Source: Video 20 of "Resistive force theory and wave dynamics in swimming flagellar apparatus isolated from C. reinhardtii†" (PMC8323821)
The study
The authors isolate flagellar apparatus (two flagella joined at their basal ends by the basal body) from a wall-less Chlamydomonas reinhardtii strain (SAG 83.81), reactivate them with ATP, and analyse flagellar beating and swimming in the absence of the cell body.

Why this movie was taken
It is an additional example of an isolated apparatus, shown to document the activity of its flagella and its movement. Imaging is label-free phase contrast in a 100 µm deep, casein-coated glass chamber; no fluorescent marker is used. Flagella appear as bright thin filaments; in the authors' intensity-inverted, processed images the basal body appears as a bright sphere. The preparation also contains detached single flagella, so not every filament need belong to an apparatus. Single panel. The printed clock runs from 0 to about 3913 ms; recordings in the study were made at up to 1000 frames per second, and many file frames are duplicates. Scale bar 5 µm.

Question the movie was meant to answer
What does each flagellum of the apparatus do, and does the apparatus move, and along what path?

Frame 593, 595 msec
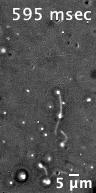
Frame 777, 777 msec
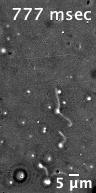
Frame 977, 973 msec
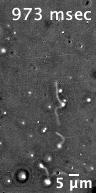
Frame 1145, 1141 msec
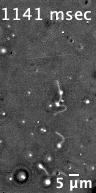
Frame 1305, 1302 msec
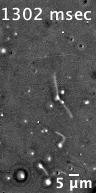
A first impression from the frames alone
Forward speed is modulated once per roll; a tilted helix explains this poorly because the apparatus stays in focus, so a nearby wall is a candidate. Seen: with the beat at 37 to 43 Hz throughout, the beat-averaged advance falls to about 3 to 8 µm/s near every second edge-on phase (about 609, 1064, 1590, 1995, 2400, 2820, 3216, 3598 msec) and rises to about 15 to 20 µm/s near the alternate ones (about 805, 1340, 1785, 2180, 2611, 3003, 3409, 3790). Estimate: a zigzag of about 2.6 µm peak to peak and a turn of about 0.4 s give a transverse speed near 20 µm/s. To produce a forward modulation of about 8 µm/s by projection, the helix axis would need a tilt of about 20 to 25 degrees. Over 45 µm that would mean 15 to 20 µm of depth, yet both shafts stay fairly sharp to the end. Inference: the folds point alternately toward and away from a nearby glass surface, and drag or thrust differs between the two. Stationary filaments in the same focal plane make a nearby wall plausible. An intrinsic effect is also possible.

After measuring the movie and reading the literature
One-armed swimming flagella surge once per roll
In one isolated pair of algal flagella with only one beating, forward movement nearly stopped and then sped up in each of eight rolls about its long axis, and viewing angle alone does not explain it; the cause was not tested.

What is missing comes first. Height above the glass was never measured, no comparable movie was available (0 of 5 opened), and my one wall calculation is against a simple wall effect. The surge is seen; its cause is not.

The apparatus swims with its idle flagellum leading and the beating one trailing. I tracked the bright basal body in every decoded image. Its path is a zigzag of about 2.4 µm peak to peak at 2.33 Hz under a beat near 40 Hz. The apparatus does roll: the sideways wiggle of each beat, signed against beat phase, reverses every roll and averages to almost zero.

The speed modulation is there in 8 of 8 rolls. Folded on the roll, forward speed goes from about 2 to 21 µm/s around a mean of 12. Steady swimming with the same wiggle and noise would show only 10 to 14. Stationary marks do not move at this frequency.

The first reader doubted a tilted helix because focus stays good. The tracks give a stronger argument. A helix tilted out of the image plane should surge when the basal body is at its left or right extreme. It surges while crossing the middle in one direction instead, in 8 of 8 rolls. A tilt within the image plane could do that, but then the tip of the idle flagellum, which swings about 100 degrees out of step, should surge out of step. In 5 of 5 usable rolls its phase misses that prediction by 57 to 86 degrees.

How much surge the whole body shares is less certain. With both tilts free, the residual is clear and consistent in 3 of 5 rolls, weak in one and out of phase in one with a poor tip track. Two tip methods also differ in amplitude.

A body of constant gait in open, still fluid should screw forward steadily (established physics), so a surface or a roll-locked gait change is needed. The authors describe swimming near the substrate, though not for this movie. Against a wall, simple drag gives 2 to 13 percent modulation at the closest height tried where about 70 percent is seen, roll is nearly uniform and heading follows the body axis. Against a gait change, beat frequency does not vary with roll, although wiggle size does. I put close wall interaction at about 40 percent.

The paper captions this movie only as straight swimming with one active flagellum; its Fig. 2 is another, circling apparatus. The nearest opened work, on rolling Chlamydomonas cells, describes roll and helices but no surge per roll in the passages read. This is one apparatus.

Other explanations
1) Tilted helix: rejected as main cause by phase (8 of 8 rolls) and tip phase (5 of 5), checks. A partial share is allowed: fitted tilts about 12 deg in plane and 6 deg out of plane. The once-per-roll y-wiggle (0.48-0.74 µm, coherence 0.458 vs null 0.356) could also come from tilt. About 12% that it explains most.
2) Gait change locked to the roll. For: the same y-wiggle variation. Against: beat frequency unchanged, and no evident reason to lock to roll. About 25%.
3) Flexing of the idle flagellum or tip-tracking bias: two tip methods differ in amplitude and 2 of 5 rolls give a weak or out-of-phase residual. About 15%.
4) Flow, debris or stage: stationary marks are still; a bead is adjacent near 1.45-1.6 s but the surge is in all 8 rolls. About 5%.
5) Sampling alias or beat leakage: null control excludes this size. Under 3%.

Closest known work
Nearest opened: PMC7617974 (passages). Chlamydomonas cells roll at 1-2 Hz from non-planar beating and swim helically. Same: similar roll rate, 3D beat. Left as new: whole-body surge once per roll in a one-flagellum apparatus without a cell body; no such surge in the passages read.
PMC8323821 (source, opened): helical/circling basal-body path at 0.63 Hz; no rolling one-flagellum surge.
PMC8249298 (passages): human sperm roll continuously near a boundary; no forward-speed modulation at roll frequency in passages read.
PMC11809349 (passages): simulated asymmetric 3D beats give rotation and progressive paths; boundaries neglected.
PMC8387022 (passages): rolling lets asymmetric bovine sperm progress and follow walls; no surge per roll in passages read.
PMC6023239, PMC4354980 (abstracts only): alternating roll chirality, and episodic rolling with transient attachment, in mouse sperm.

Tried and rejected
Tilted helix by phase; in-plane tilt by comparing tip and basal body; stage motion by debris tracks; beat leakage by a null with the real wiggle; averaging-window choice; beat-frequency modulation by roll coherence. Simple near-wall drag came out far too weak. Brightness gave no usable depth sign. s009 failed as a comparison because it tumbles without advancing.

